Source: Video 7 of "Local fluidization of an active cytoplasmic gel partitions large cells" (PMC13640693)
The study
The authors use Xenopus egg extract, Xenopus embryos and live medaka fish embryos to ask how the contents of very large cells are moved and divided up around mitosis.

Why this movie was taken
It follows cytoplasmic motion in a living medaka (Oryzias latipes) embryo, imaged from the 2-cell to the 4-cell stage, with no drug treatment mentioned. The embryo expresses EGFP-α-tubulin (microtubules). Fluorescent 0.5 µm beads, PEG-coated to prevent protein binding, were injected into one blastomere at the 2-cell stage. Left: microtubules green, beads cyan. Right: the microtubule image in grey with velocity arrows averaged over 40 s; bead arrows are coloured by direction (colour wheel), centrosome arrows are black. Spinning-disc confocal, maximum projection of 11 planes 2 µm apart, 24–25 °C. The printed clock (h:min:s) runs from 0:00:00 to 0:14:48, about 10 s per frame. Scale bars 100 µm; the black key arrow is 10 µm/min.

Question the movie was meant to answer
How, if at all, do beads in the cytoplasm move during this period, and how does their motion compare with that of the centrosomes?

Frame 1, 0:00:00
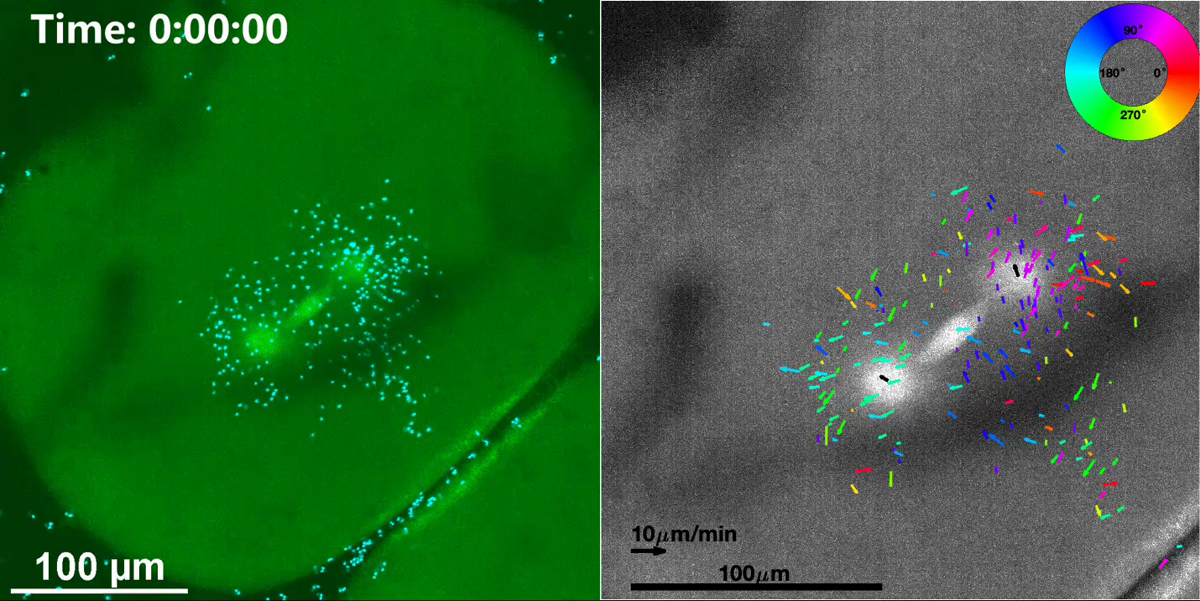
One blastomere of the 2-cell medaka embryo is in mitosis, dividing a cell hundreds of micrometres wide, perched on yolk, with a spindle that fills only a small part of it. EGFP-α-tubulin shows a compact spindle between two bright asters whose centrosomes sit roughly 65-70 µm apart. Thinner links set the narrow lozenge midway off from the asters. This may be anaphase, but medaka metaphase spindles are also dense at their middle, and their centrosomes move apart gradually from early mitosis [PMC10834446]; without labelled chromosomes the stage stays open. The spindle lies parallel to the first cleavage boundary, as expected if the second cut is to cross the first.

In frog and zebrafish zygotes, dynein separates the asters before their microtubules reach the cortex, so it presumably pulls from organelles [PMC7759381]. The beads, coated against protein binding, should have no motor-driven route of their own, so they test whether bulk cytoplasm stays put, flows past the asters or travels with them.

Beads already surround the spindle and crowd the asters. Around each aster many head poleward and outward, away from the midzone, at a few µm/min, similar in speed to the centrosomes. Directions match less well: both centrosome arrows share a component away from the cleavage boundary, as do beads on the boundary side of the spindle, so whole-spindle drift may contribute. Farther beads are more disordered. Beads in the cleft and outside the cell are not reporting on cytoplasm.

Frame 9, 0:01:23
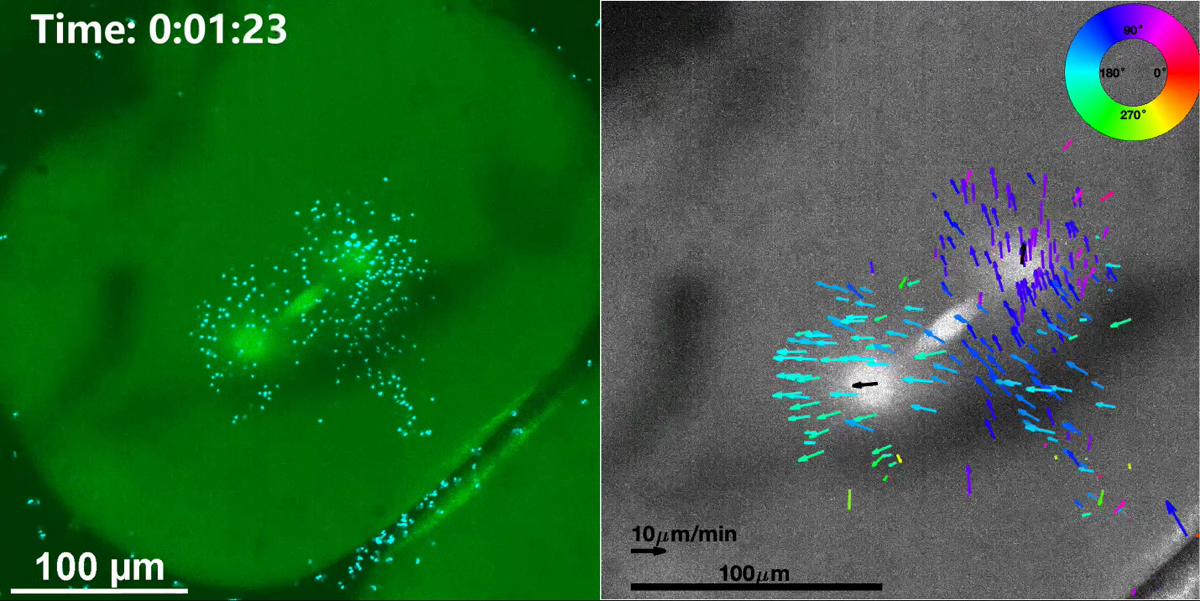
The two asters are now pulling apart, and the surrounding cytoplasm moves with them. The centrosomes have gone from about 67 to 76 µm apart, roughly 6-8 µm/min, while the spindle's tubulin-rich middle stays between them and keeps its length, so the centrosomes are leaving the spindle rather than stretching it. Beads beside each aster match their centrosome in direction and approximate speed, typically 4-6 µm/min. Beads ahead of a centrosome move away from it and those behind follow, so they are neither drawn into the aster centre nor streaming backward past it. This fits an aster that carries cytoplasm as a coherent body, perhaps entangled in its microtubules and organelles, although bulk flow carrying both asters and beads is not excluded.

The asters did not start together: beads around one aligned by about 30 s, those around the other only between 0:52 and 1:13. Both paths combine separation with a shared shift away from the first cleavage boundary at about 4 µm/min. Beads behind the spindle join it, and the spindle's middle has moved about 4 µm that way. The cell edge moves only about 1-3 µm, mostly inward, and beads nearest the cleavage barely join, so this is internal flow, not stage drift; uneven dynein pulling is one possible cause.

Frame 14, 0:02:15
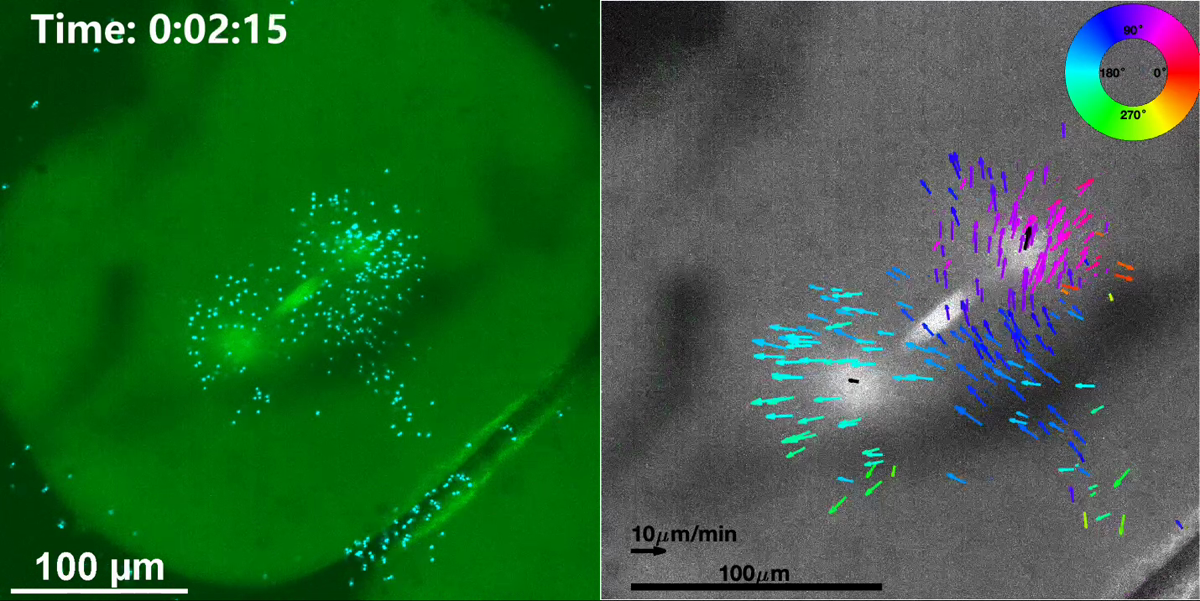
The asters keep separating, faster now, and the moving cytoplasm around each also spreads apart. The centrosomes go from about 76 to 86 µm apart, near 11 µm/min, while the tubulin-rich midzone begins to lengthen, from roughly 19 to 23 µm, consistent with anaphase. The midzone also shifts another 4-5 µm away from the first cleavage boundary, as do many beads behind it, so spindle and cytoplasm share that drift.

Beads around the aster nearer the upper cell edge turn progressively toward the spindle axis, as does its centrosome, and those on its outer flank fan sideways. A rigidly translating aster would not diverge like this; probably the aster is growing and its cytoplasm is stretching as it is pulled from many sites.

Around the other aster, beads on all sides keep moving outward, typically at about 6 µm/min and up to about 8. Its centrosome travels at a similar pace, about 7 µm/min, so the match there stays close. One short centrosome arrow at 0:02:15 has no matching pause in the aster's position, so it probably reflects tracking of a glow that is growing broader and dimmer.

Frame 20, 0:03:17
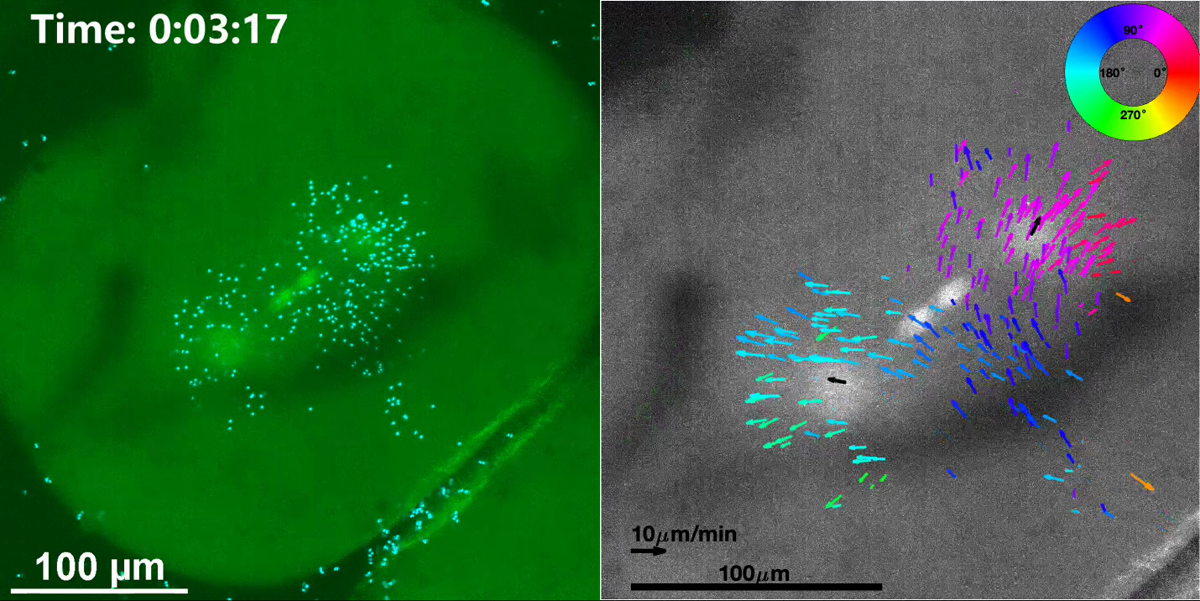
The asters separate steadily and the cytoplasm sorts into two bodies, each following its nearer aster. The centrosomes go from about 86 to 97 µm apart, still 10-11 µm/min. Beads around each aster still largely match their centrosome, at typically 5-6 µm/min, and around the aster nearer the upper cell edge the fan widens, with outer-flank beads turning sideways at up to about 7 µm/min. This supports a stretching aster.

Between the asters, beads on the side facing the first cleavage keep moving toward the midzone at about 4 µm/min while those nearer either aster veer off with it. Probably cytoplasm is replacing what the asters carry away; in frog extract, organelles likewise flow into the space that moving asters vacate [PMC7759381].

Near the end, the tubulin-rich midzone dims at its middle, leaving two lobes about 15-19 µm apart. That suggests anaphase reorganisation, by microtubule loss at the centre or by separating half-spindles; without labelled chromosomes I cannot choose.

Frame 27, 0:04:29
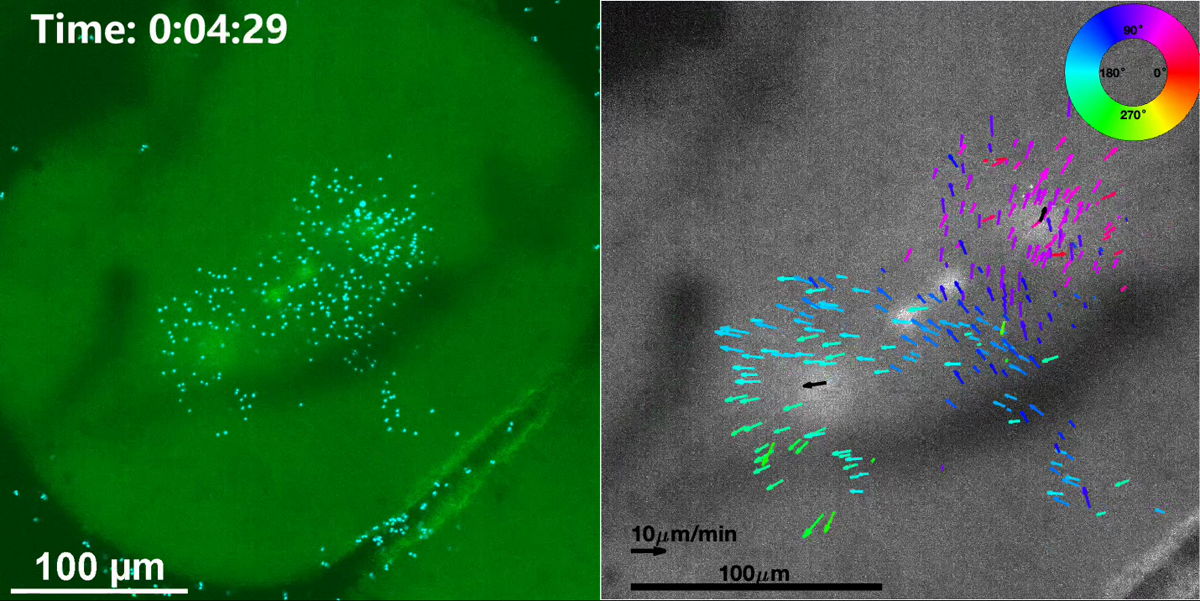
The asters are still separating, now slightly unevenly, and each one's cytoplasm changes pace with it. The centrosomes go from about 97 to 108 µm apart, near 9 µm/min, with the aster farther from the upper cell edge now doing slightly more of the moving. Around the other aster, beads slow from typically 5 to 3-4 µm/min and the strong sideways stream on its outer flank fades. Beads around the faster aster keep about 5-6 µm/min and now fan out ahead of it. Such local matching suggests cytoplasm is coupled to its own aster, although separate flows could still carry each pair. Unequal dynein pulling may explain the asymmetry.

Between the asters beads still split into two streams, while both streams keep drifting away from the first cleavage at 3-4 µm/min.

The midzone lobes dim and move from under 20 to about 20-22 µm apart. This favours separating half-spindles, probably with microtubule loss too. The lobes separate more slowly than the centrosomes, so each aster is pulling ahead of its lobe, as medaka centrosomes are known to move off their spindle poles [PMC10834446].

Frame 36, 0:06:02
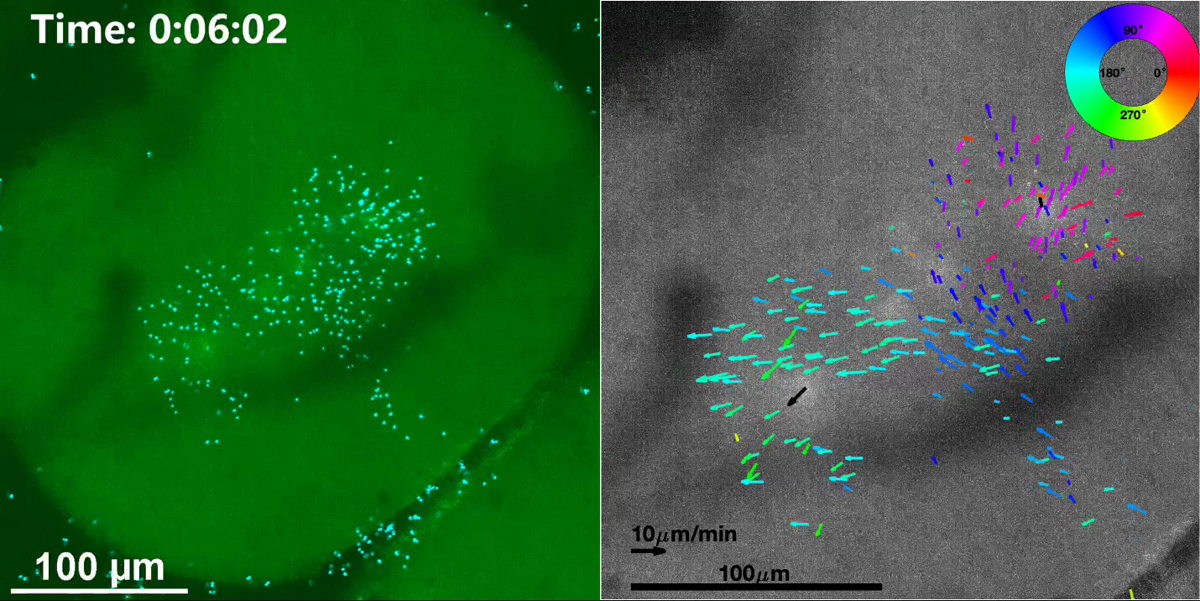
The asters keep separating more slowly, and the aster farther from the upper cell edge keeps the lead, with its cytoplasm keeping up. The centrosomes go from about 108 to 119 µm apart, averaging nearer 7 than 10 µm/min. Around the slower aster, beads weaken to roughly 2-4 µm/min and their directions fan out or become mixed, whereas beads around the faster aster hold about 5-6. Both asters are still more than 100 µm from the visible cell edges ahead of them, so reaching the edge does not explain the difference; weaker pulling on the slower aster is a guess.

In the last 10-20 s the faster centrosome's arrow turns onto the spindle axis, losing its drift away from the first cleavage. Neighbouring beads lose that drift more gradually, so coupling is loose, or the diffuse aster centre is tracked imprecisely.

The midzone lobes fade further and separate only slightly, to about 25 µm, so microtubule loss now dominates there. They still drift about 5 µm away from the first cleavage with the beads behind them, so that flow does not need a robust midzone. No second furrow is visible.

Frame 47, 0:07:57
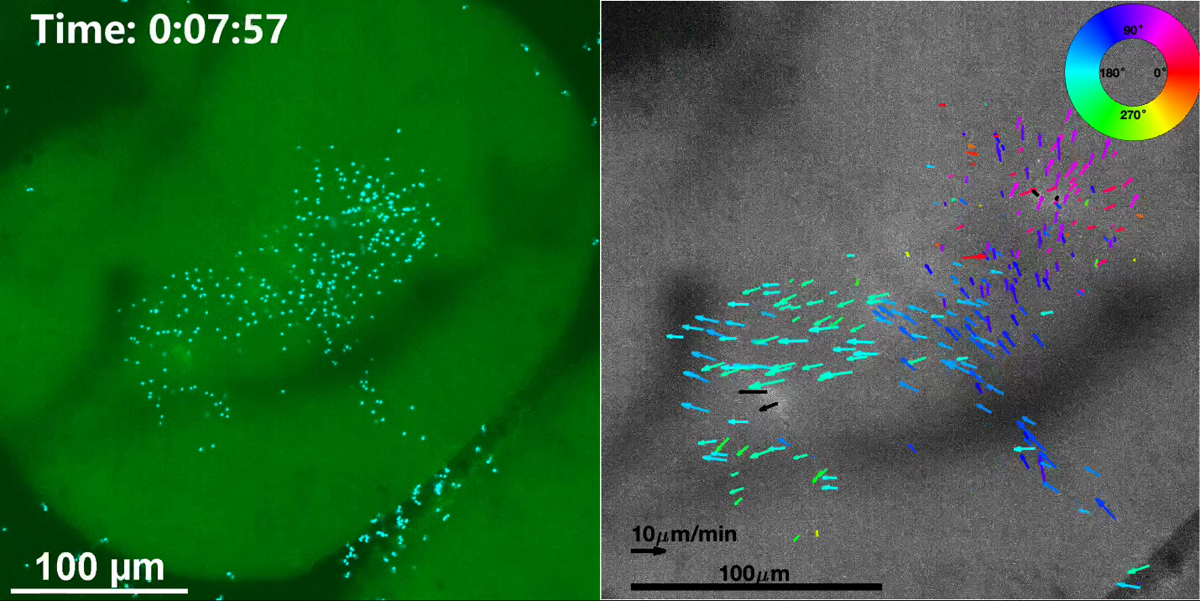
Each aster now probably contains two separating centrosomes, while the asters themselves keep moving apart. The aster nearer the upper cell edge is tracked with two arrows from 0:07:15 and both are from 0:07:26, the sibling centres only about 6-8 µm apart. Medaka centrosomes are known to separate after each early mitosis, before the next spindle [PMC10834446]. The faster aster's pair lies roughly across the spindle axis, with both members heading outward at unequal speeds.

The midpoints of the two pairs are about 136 µm apart, up from 119, and the aster farther from the upper cell edge did most of the travelling, about 13 µm against 6. The other centrosome's sideways spurt around 0:06:44-0:06:55 had no matching shift in its beads, so it may reflect tracking a splitting centre. The faster centrosome's turn onto the axis eased by 0:07:15, when it again headed nearly the same way as its neighbouring beads. It moves at roughly 7-8 µm/min and they at typically 5-6, so the cytoplasm follows but lags slightly.

Beads on the first-cleavage side speed up toward the midzone, now nearly faded, from about 2.5 to nearly 5 µm/min, supporting replacement flow behind the departing asters. No second furrow is visible.

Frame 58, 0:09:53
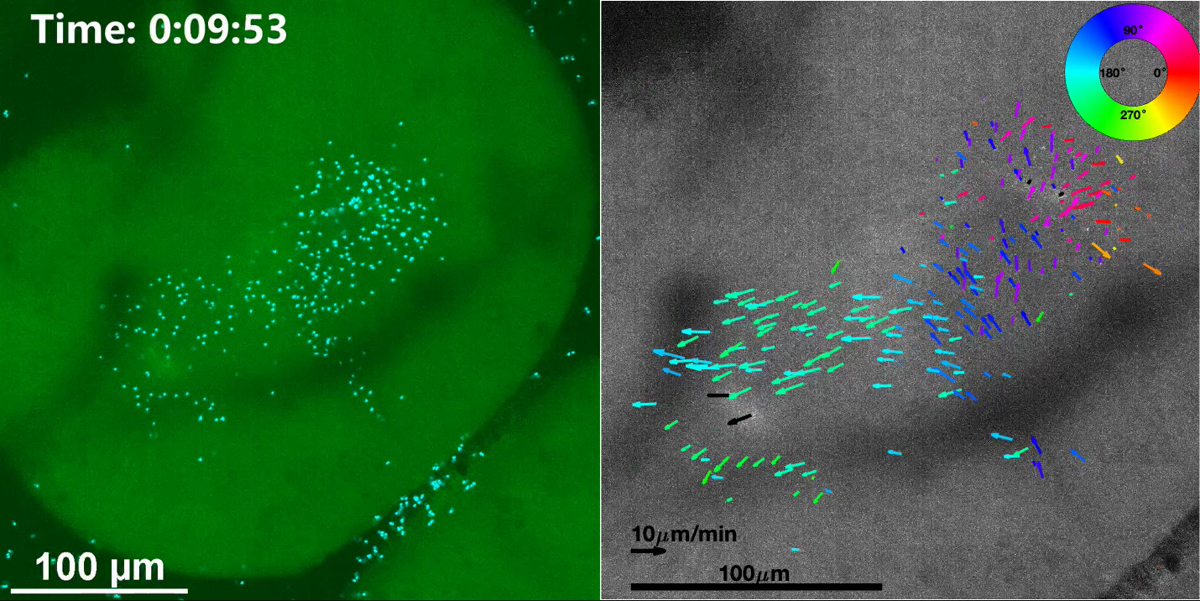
The two sibling centrosomes inside each aster keep parting, from roughly 7-8 to 12-13 µm, strengthening the case that each aster now holds a real pair. Both pairs lie more across than along the old spindle axis, as expected if the next spindles form perpendicular to this one.

The asters still separate, but more slowly: the pair midpoints go from about 136 to 150 µm, near 7 µm/min, almost all from the aster farther from the upper cell edge. Its trailing cytoplasm follows at typically 5-6 µm/min, the fastest beads near 8, so the aster is not leaving cytoplasm behind. The other aster has nearly stopped as a unit, yet its beads spread to both sides at 2-4 µm/min. Probably the aster is still expanding, or cytoplasm is starting to divide between siblings. One sibling's spurt around 0:08:39-0:09:00 had no equally fast bead movement, so local coupling is loose or tracking imprecise.

Beads thin out on the faster aster's side of the gap between the asters, and the replacement stream from the first-cleavage side weakens to about 3 µm/min. No second furrow is visible.

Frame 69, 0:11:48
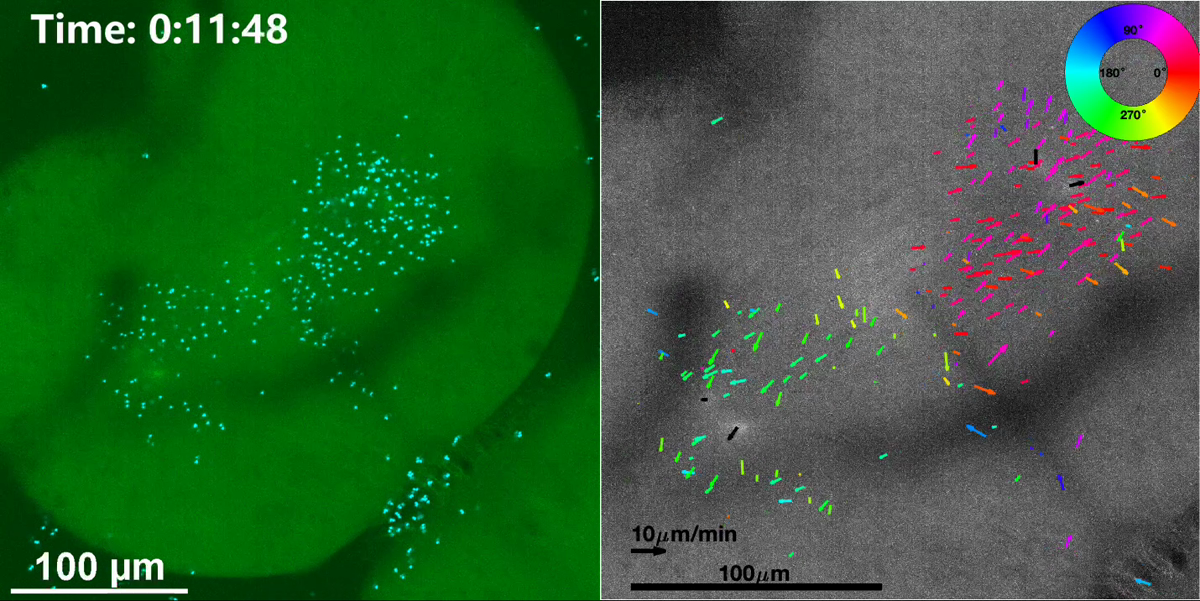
The asters even out as the lead passes from one to the other. Each has moved about 7 µm, taking the pair midpoints from about 150 to 162 µm apart. The aster farther from the upper cell edge leads at first, but by about 0:10:45-0:11:00 it has slowed to about 3 µm/min while the other has risen to about 4.

Cytoplasm changes with them. Beads trailing the aster that speeds up first stream away from the first cleavage, then turn outward along the spindle axis at about 3-5 µm/min by 0:11:17. Around the other aster, beads drop from typically 5-6 to about 3 µm/min and turn partly back toward the first cleavage.

Between the asters, the inflow toward the old midzone has ended by about 0:11:17 and then slightly reverses, and beads part to either side. The second furrow is beginning at the first-cleavage side: the cell edge there dents from about 0:10:56-0:11:17, and a faint tubulin-poor line runs inward from the notch by 0:11:48. Cytoplasm between the asters is therefore still being assigned to the future daughters as the cut starts, probably with local cell rounding helping to reverse the inflow.

Siblings are now about 16 µm apart, still mostly across the old spindle axis.

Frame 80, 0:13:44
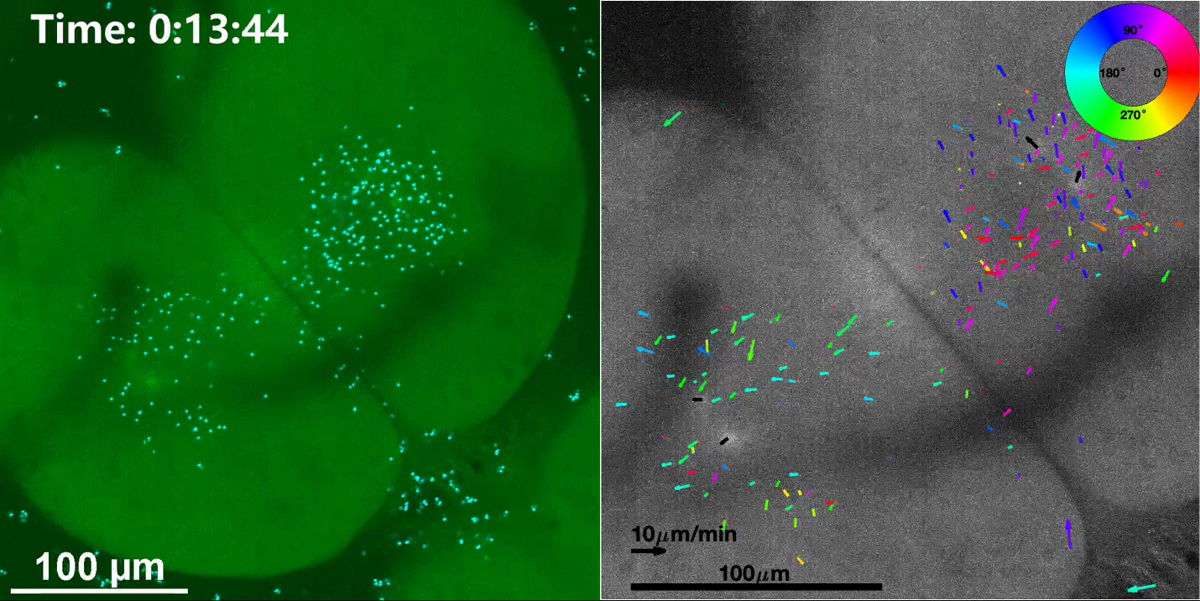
The blastomere is now cleaving, and the furrow advances between the two bead-filled cytoplasms the asters have already pulled apart. The notch on the first-cleavage side deepens, and the thin tubulin-poor line running from it, clear there by 0:12:30-0:12:51, lengthens toward the opposite cell edge, which is indented by 0:13:44. It crosses the old spindle axis between the asters, as expected for a furrow positioned where they meet. The sister blastomere furrows almost in step. Beads part on either side of the line, with few left along it, supporting partition ahead of the advancing furrow.

Aster separation is nearly over: pair midpoints go from about 162 to 171 µm apart, each aster moving about 4 µm. Around the aster nearer the upper cell edge, one centrosome turns away from the first cleavage at 0:12:51; its sibling and many beads follow by 0:13:23, mostly at 2-4 µm/min. Beads in the other daughter lose their movement toward the first cleavage, so cell reshaping or whole-embryo shift may contribute. Siblings are roughly 18-21 µm apart.

